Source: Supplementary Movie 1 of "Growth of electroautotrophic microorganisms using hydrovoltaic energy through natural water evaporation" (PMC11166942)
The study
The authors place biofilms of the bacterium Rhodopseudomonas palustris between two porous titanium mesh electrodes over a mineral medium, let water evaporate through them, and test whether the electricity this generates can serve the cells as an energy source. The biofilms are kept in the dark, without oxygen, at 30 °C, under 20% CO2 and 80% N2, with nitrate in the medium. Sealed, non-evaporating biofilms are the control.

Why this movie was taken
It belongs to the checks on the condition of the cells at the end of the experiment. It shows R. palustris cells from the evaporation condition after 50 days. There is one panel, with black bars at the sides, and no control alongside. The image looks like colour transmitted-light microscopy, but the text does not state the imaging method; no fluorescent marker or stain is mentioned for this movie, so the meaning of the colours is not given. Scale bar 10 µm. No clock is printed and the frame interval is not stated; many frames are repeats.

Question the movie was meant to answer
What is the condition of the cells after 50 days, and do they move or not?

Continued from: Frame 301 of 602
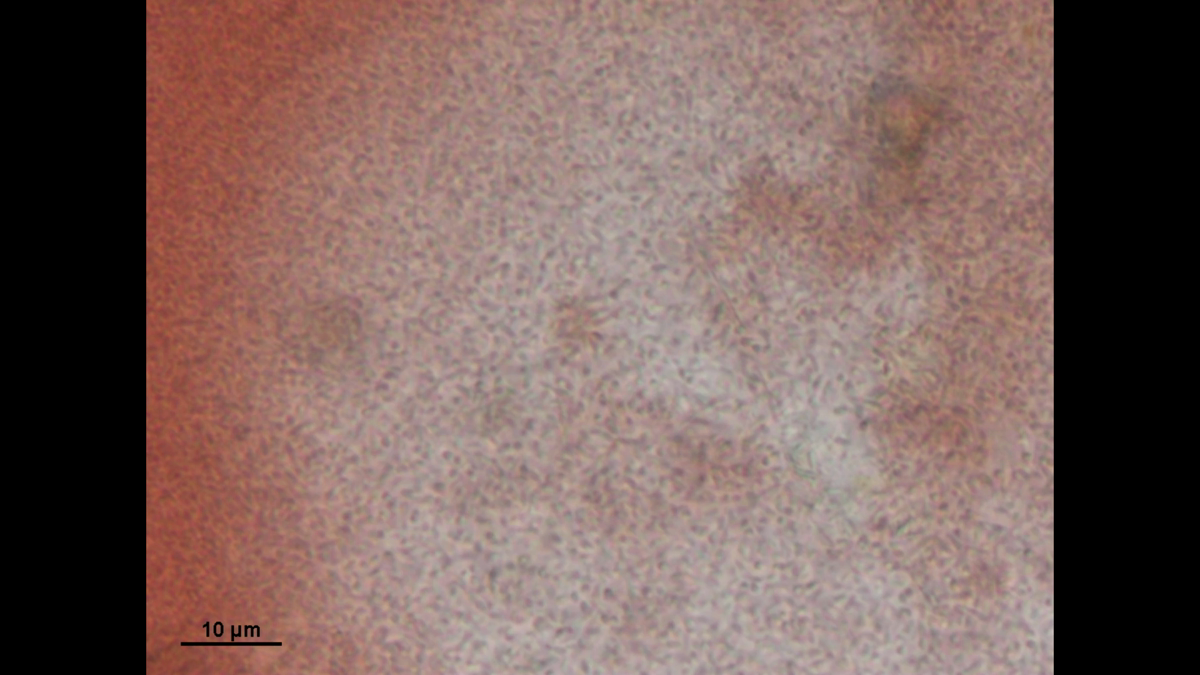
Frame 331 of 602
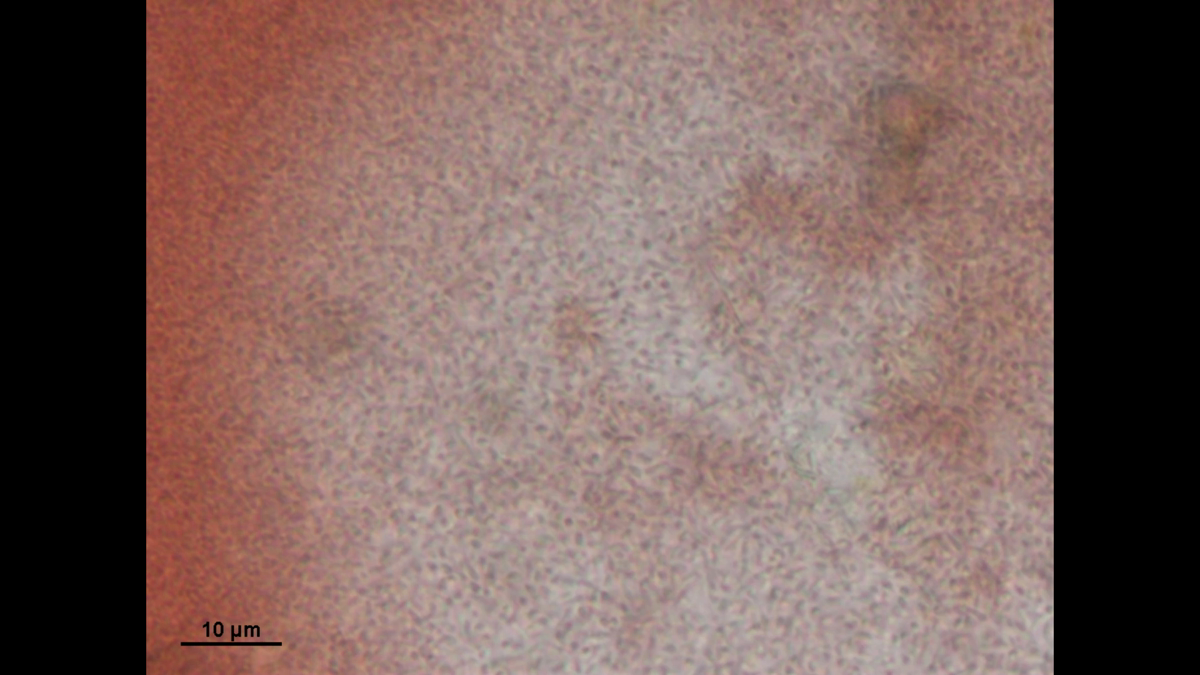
The community has not changed state: attached cells hold while the suspended rods keep mixing. The tuft keeps its core and near-parallel fringe throughout, so the short rods remain its lasting projections.

At the clump below the large dark body, outward-pointing rods are again distinct at the end. They keep the same places through the interval, and the large body beside them is no sharper than before, so this is a standing fringe of attached cells that shows best when few free cells lie over it, not newly attached ones.

The blurred bodies reverse their recent changes. The one near the tuft briefly looks larger and rounder, then fades, while the one near the dense margin loses its rounded outline. Such brief reversals fit free cells moving across fixed bodies, not growth or breakup.

The loose rods keep stepping at random at the same pace, with a slow drift beside the margin of about 0.04 µm per image. They are mobile, but flagellar swimming is still not demonstrated.

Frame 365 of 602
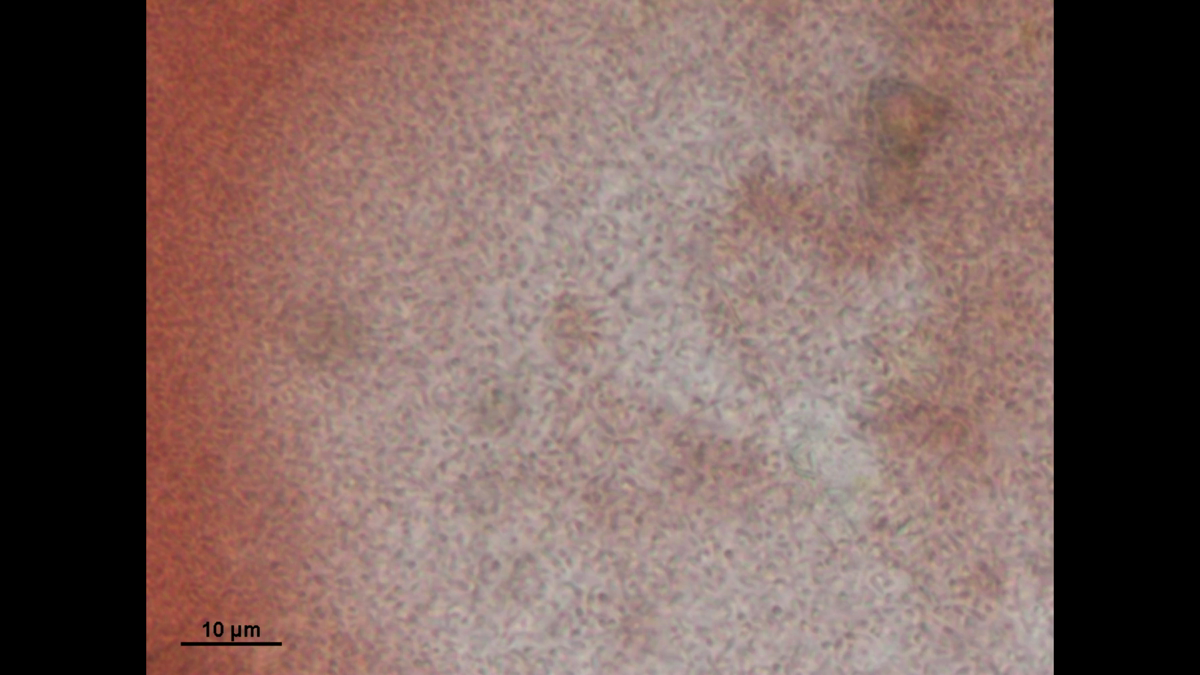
The attached cells keep their hold while the suspended rods go on mixing. The tuft's core stays put and several near-parallel rods still project toward the clearer area. Their tips differ between moments but the row persists, as expected for cells gripped at one end and free at the other.

The blurred body nearest the tuft varies in outline, then looks smaller and darker-centred at the end, while the one near the dense margin looks more diffuse. These opposite changes fit different free cells crossing fixed bodies; real compaction would have to last.

The large dark body looks sharp and angular at the end, but it is the same fixed, two-lobed structure throughout, with rods held along its border. I treated it as a cell aggregate, but it could equally be a mineral or electrode particle that cells have colonized. The clump's fringe beside it is unchanged.

The free rods step at random, with the slow drift beside the margin underneath, so swimming remains unproven.

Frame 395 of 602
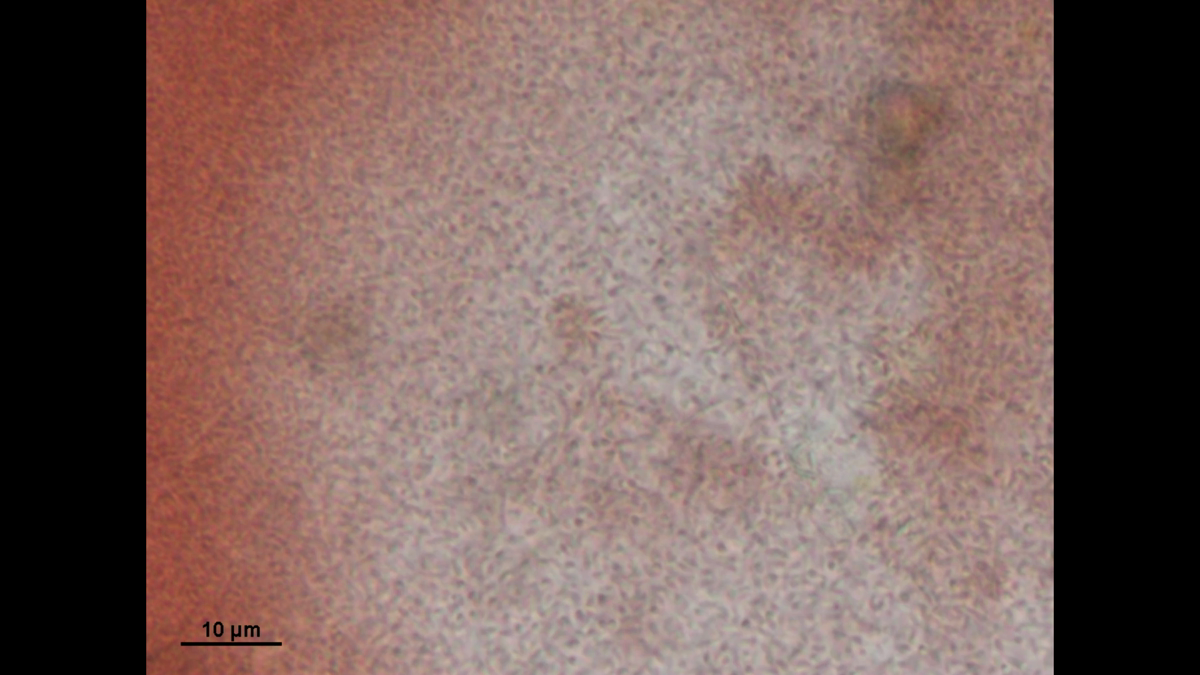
The attached cells keep their grip while the suspended rods go on mixing, and the clump below the large dark body again shows short rods pointing outward along its upper edge. They hold the same places as before, and the dark body beside them is equally distinct, so the fringe is simply better exposed when fewer free rods cover it.

The tuft keeps its core and near-parallel rods, though they look shorter and closer together at the end. The dark spot at the tip of its uppermost rod also becomes indistinct for part of the interval, while the core stays within about 0.1 µm of its place. The free ends are therefore probably tilting, with the held ends fixed.

The blurred body nearest the tuft loses its dark centre early and stays pale and spread out. Its apparent compaction therefore did not last, which fits passing cells better than real tightening.

The free rods keep stepping at random above the slow drift beside the margin. They remain mobile, but thermal motion could still explain it.

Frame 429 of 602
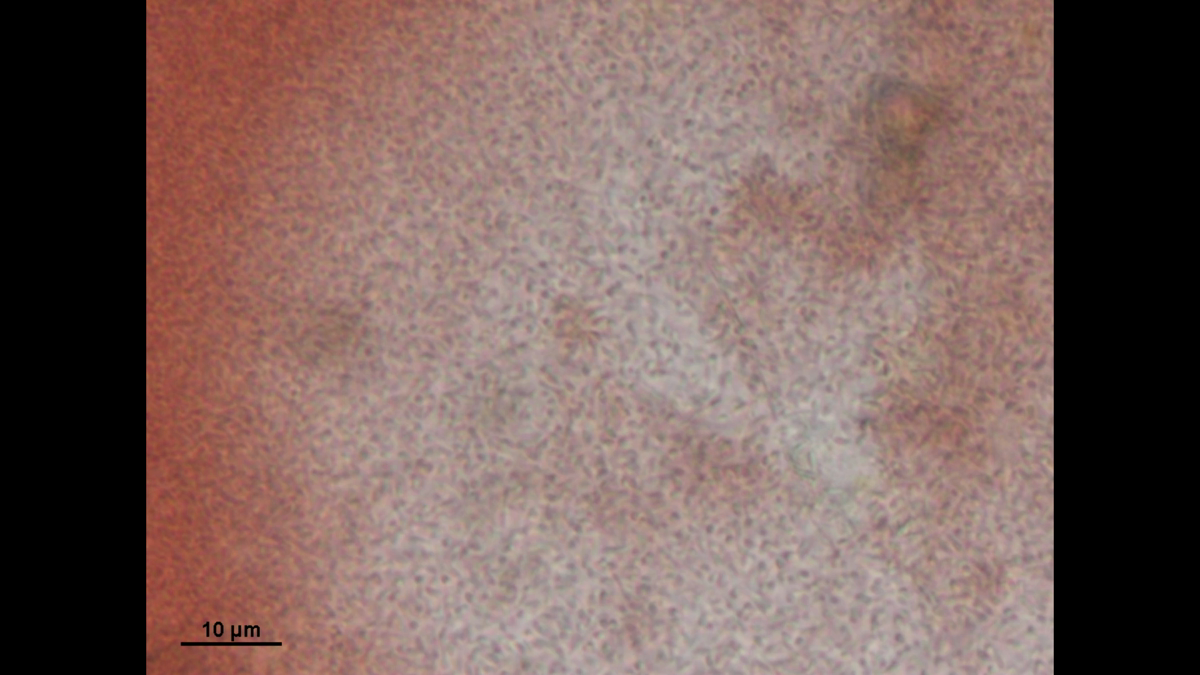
Attached cells keep their hold while the suspended rods go on mixing, and the tuft shows how firm that hold is. Its near-parallel rods stand out again through most of the interval, with the dark tip spot back at the end of the uppermost one, differing mainly at the tips. Their apparent shortening therefore did not last, which favours tilting over loss of cells. The whole tuft nonetheless leans about 0.1 µm toward the thick margin, while the clumps do not move, so its anchorage gives slightly.

Below the tuft, a small cell-poor pocket lies beside a thin, straight line early on and then fills in. The line keeps its place and remains detectable at the end; free rods probably moved over it and the pocket. It could be a chain, an elongated cell or a matrix strand, but it belongs to the attached community. Longer fixed lines of several micrometres run along the clump border facing the tuft, with attached rods beside them.

The blurred bodies do not visibly shed cells. The free rods step at random with a slow drift beside the margin, so the cells are mobile, but flagellar swimming remains unproven.

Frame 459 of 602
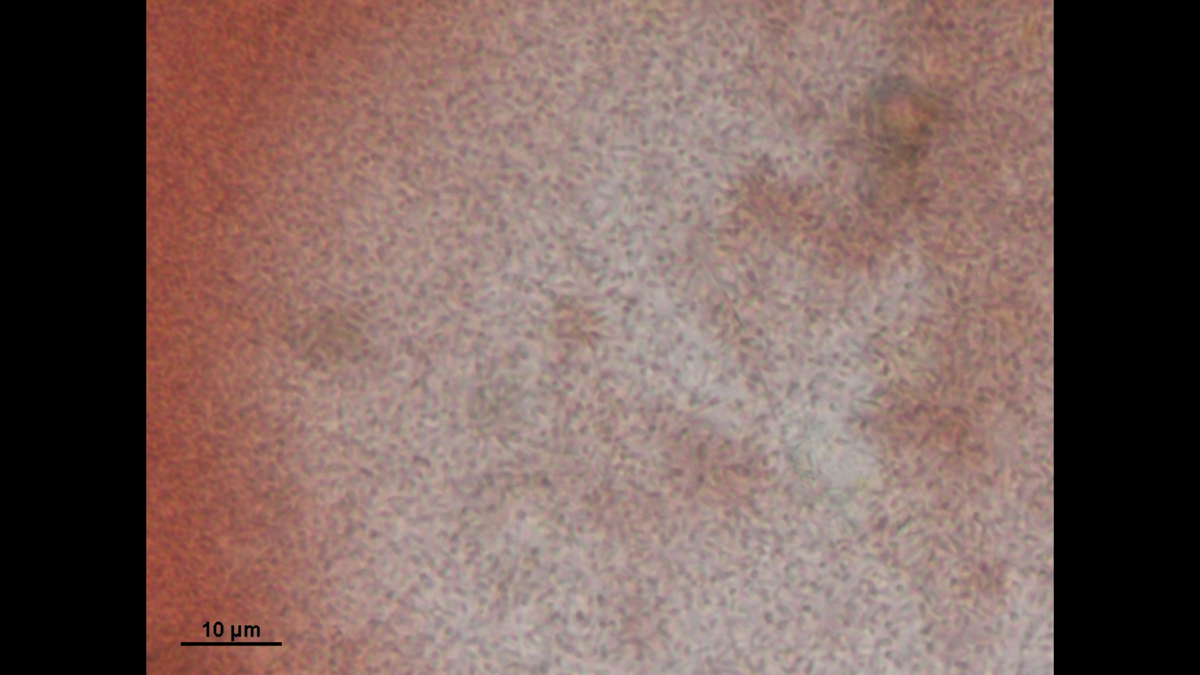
Attached cells keep their grip while the suspended rods go on mixing, and the mixing does not even out the community. The brightest cell-poor patch, between the clumps at the lower end of the clear corridor, keeps its place, size and internal detail. The rods along its border also keep their positions: they are attached, and so are small pale, sharp-edged objects within it. Freely moving cells should fill a gap only a few micrometres wide, so the space is probably already taken, by a transparent particle or cell-free matrix that the clumps have grown around.

The tuft keeps its core and near-parallel rods, with only the tips differing, as expected for cells held at one end. The blurred body below it looks more compact and darker midway, then spreads again, a brief change that free cells crossing it would produce.

The loose rods step at random at the usual pace above the slow drift beside the margin. The cells remain mobile, but this does not separate flagellar swimming from thermal motion.

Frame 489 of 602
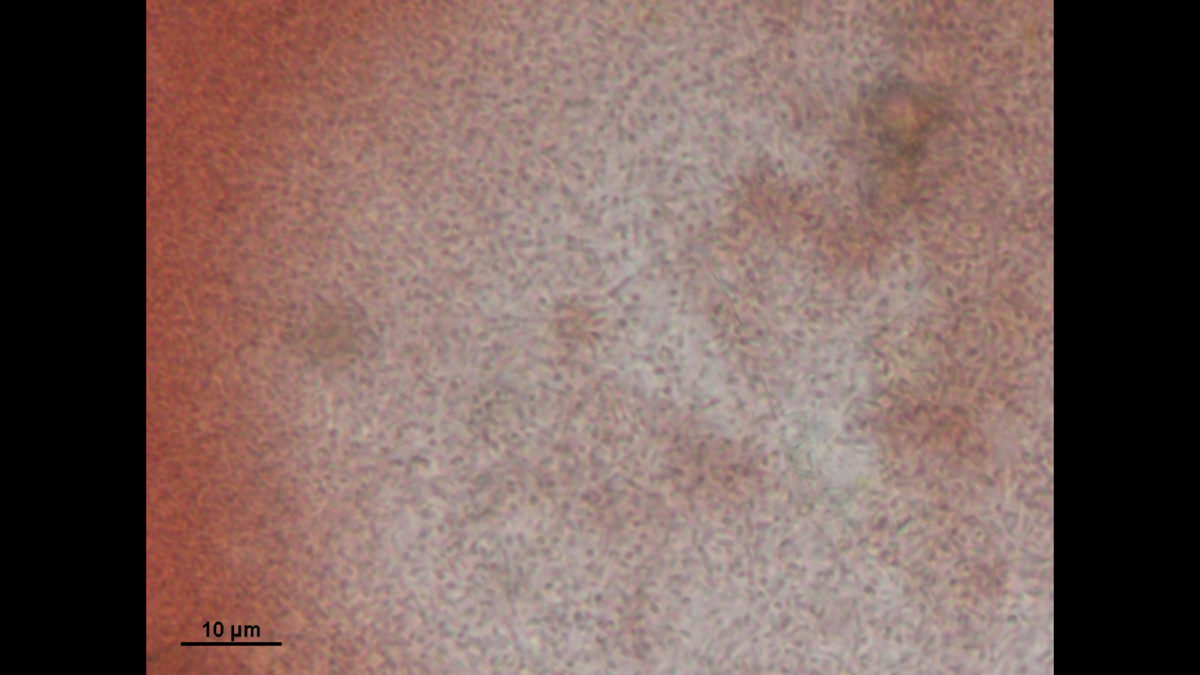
The attached cells keep their grip while the suspended rods go on mixing, and thin lines several micrometres long appear beside the tuft. By the end, one about 3 µm long runs obliquely into the clearer area and a fainter one lies on the opposite side, toward the dense margin. The oblique line is not distinct earlier in the interval, so growth is far too slow to explain it. It starts from the dark spot at the tip of the tuft's uppermost rod, which has kept its place. The tip cell, seen end-on until now, has therefore probably swung down into the plane on its attached end, though a free rod lining up with it would look the same. The fainter line lies among free cells and is probably a chance alignment. The tuft's own short, near-parallel rods persist throughout.

The cell-poor patch between the lower clumps keeps its place and border, together with the attached rods around it.

The free rods step at random above the slow drift beside the margin, so flagellar swimming remains unproven.

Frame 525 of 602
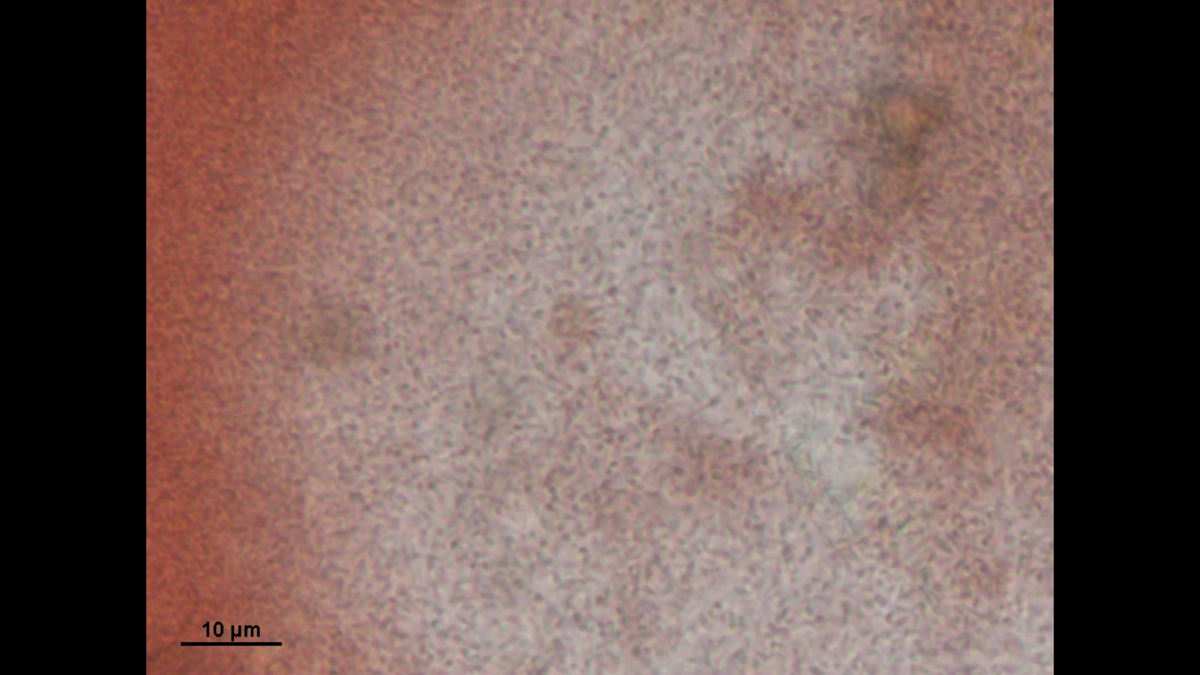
The thin lines beside the tuft disappear while its anchored rods stay. The oblique line toward the clearer area lasts into the early part of the interval and then shrinks back to the dark spot at the tip of the tuft's uppermost rod, which stays to the end. This fits a tip cell held at one end that lay flat and then stood up again, although a free rod that came and left cannot be excluded. The fainter line on the opposite side breaks up among the free cells. The tuft's short, near-parallel rods remain and are distinct at the end.

A little below the tuft, a small group of rods holds together while neighbouring cells reshuffle. Free cells blur it midway, but its rods keep their places, so it is a second group held by adhesin or matrix.

The cell-poor patch persists, and the blurred body near the tuft darkens and pales again as cells cross it. The free rods still mix by random steps above the slow drift beside the margin, so they are mobile, but swimming remains unproven.

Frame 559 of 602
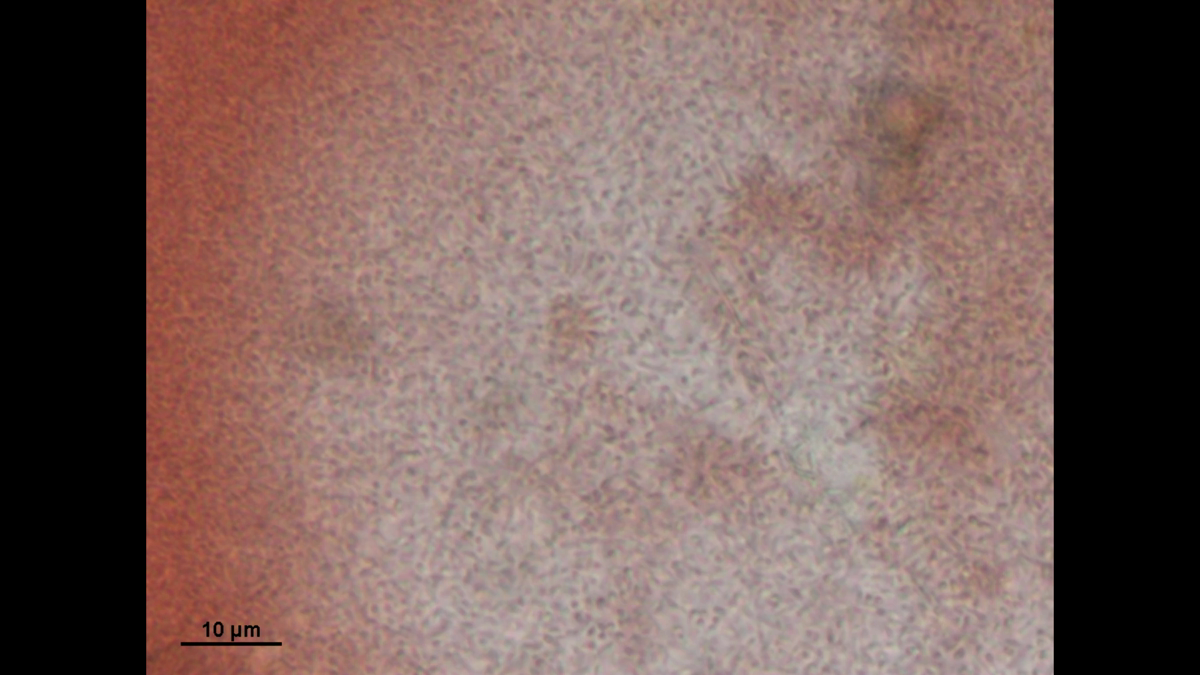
The community stays in the same state, but the tuft is yielding: its core and rods together have leaned about 0.15 µm further toward the thick margin in this interval, while the clumps keep their places within a few hundredths of a micrometre. Its rods keep their near-parallel order, so the tuft is moving on its anchorage rather than losing and replacing cells. A flexible tether of adhesin or matrix, pushed by the surrounding liquid or cells, would allow this. The clump below the large dark body keeps its short outward-pointing rods along its upper edge.

The blurred body near the dense margin ends fainter and more diffuse, probably because other cells now lie over it, since no cells are seen leaving it. The cell-poor patch keeps its border of attached rods.

The loose rods keep rearranging by random steps at an unchanged pace, and those beside the margin drift along it at about 0.06 µm per image. They are still mobile, but thermal motion remains a sufficient explanation, so an energized membrane is not demonstrated.

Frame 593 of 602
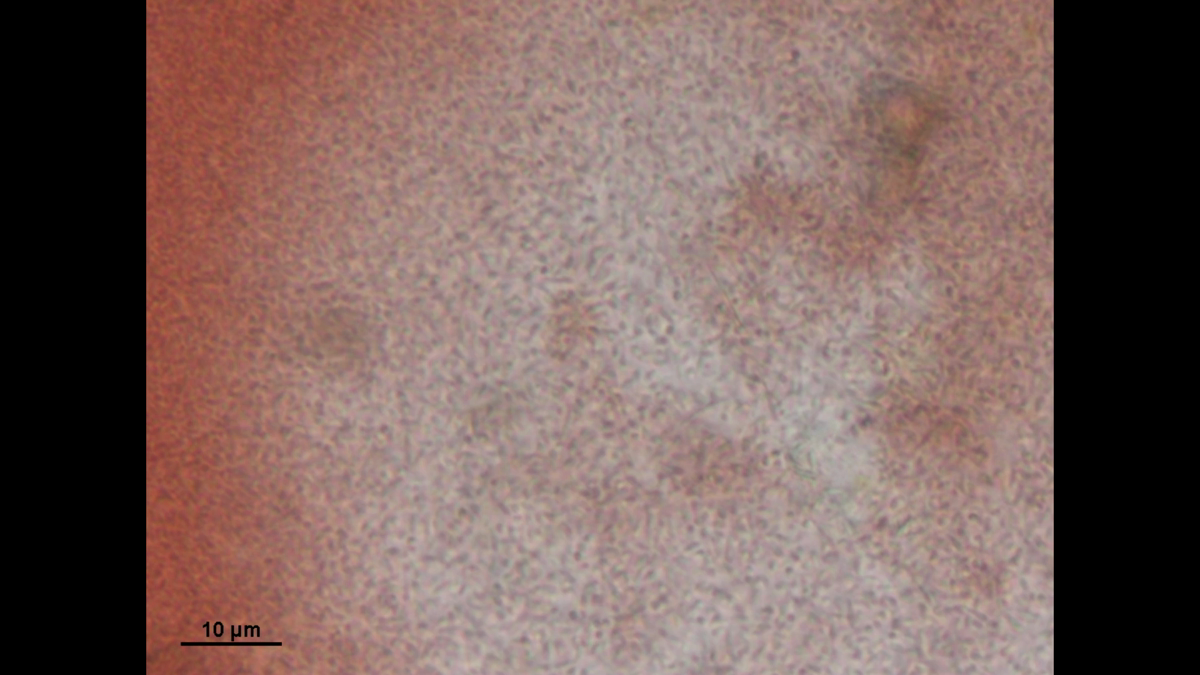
A pulse of flow sweeps the loose cells just before the end of this interval, the first abrupt change in the movie. Until then, attached cells hold and suspended rods mix by random steps. Then, within one new image, the loose cells move together along the thick margin, away from the lower clumps, by about 1 µm midway between margin and tuft. The movement falls to almost nothing at the margin and inside the clumps, the profile expected of liquid sliding between fixed walls. The cells carried along mix no more than in an ordinary step, so this is flow, not a burst of swimming; its source, perhaps a disturbance of the mount, cannot be seen.

The pulse also tests the anchorage. The tuft and the group below it are pushed about 0.3 µm the same way without coming apart, and the thick clumps do not move.

After 50 days the cells are therefore abundant and mostly intact in outline. Some are free and clearly move, others are held. Swimming is plausible, yet without a known frame interval or a killed-cell comparison, thermal motion remains sufficient and viability unproven.

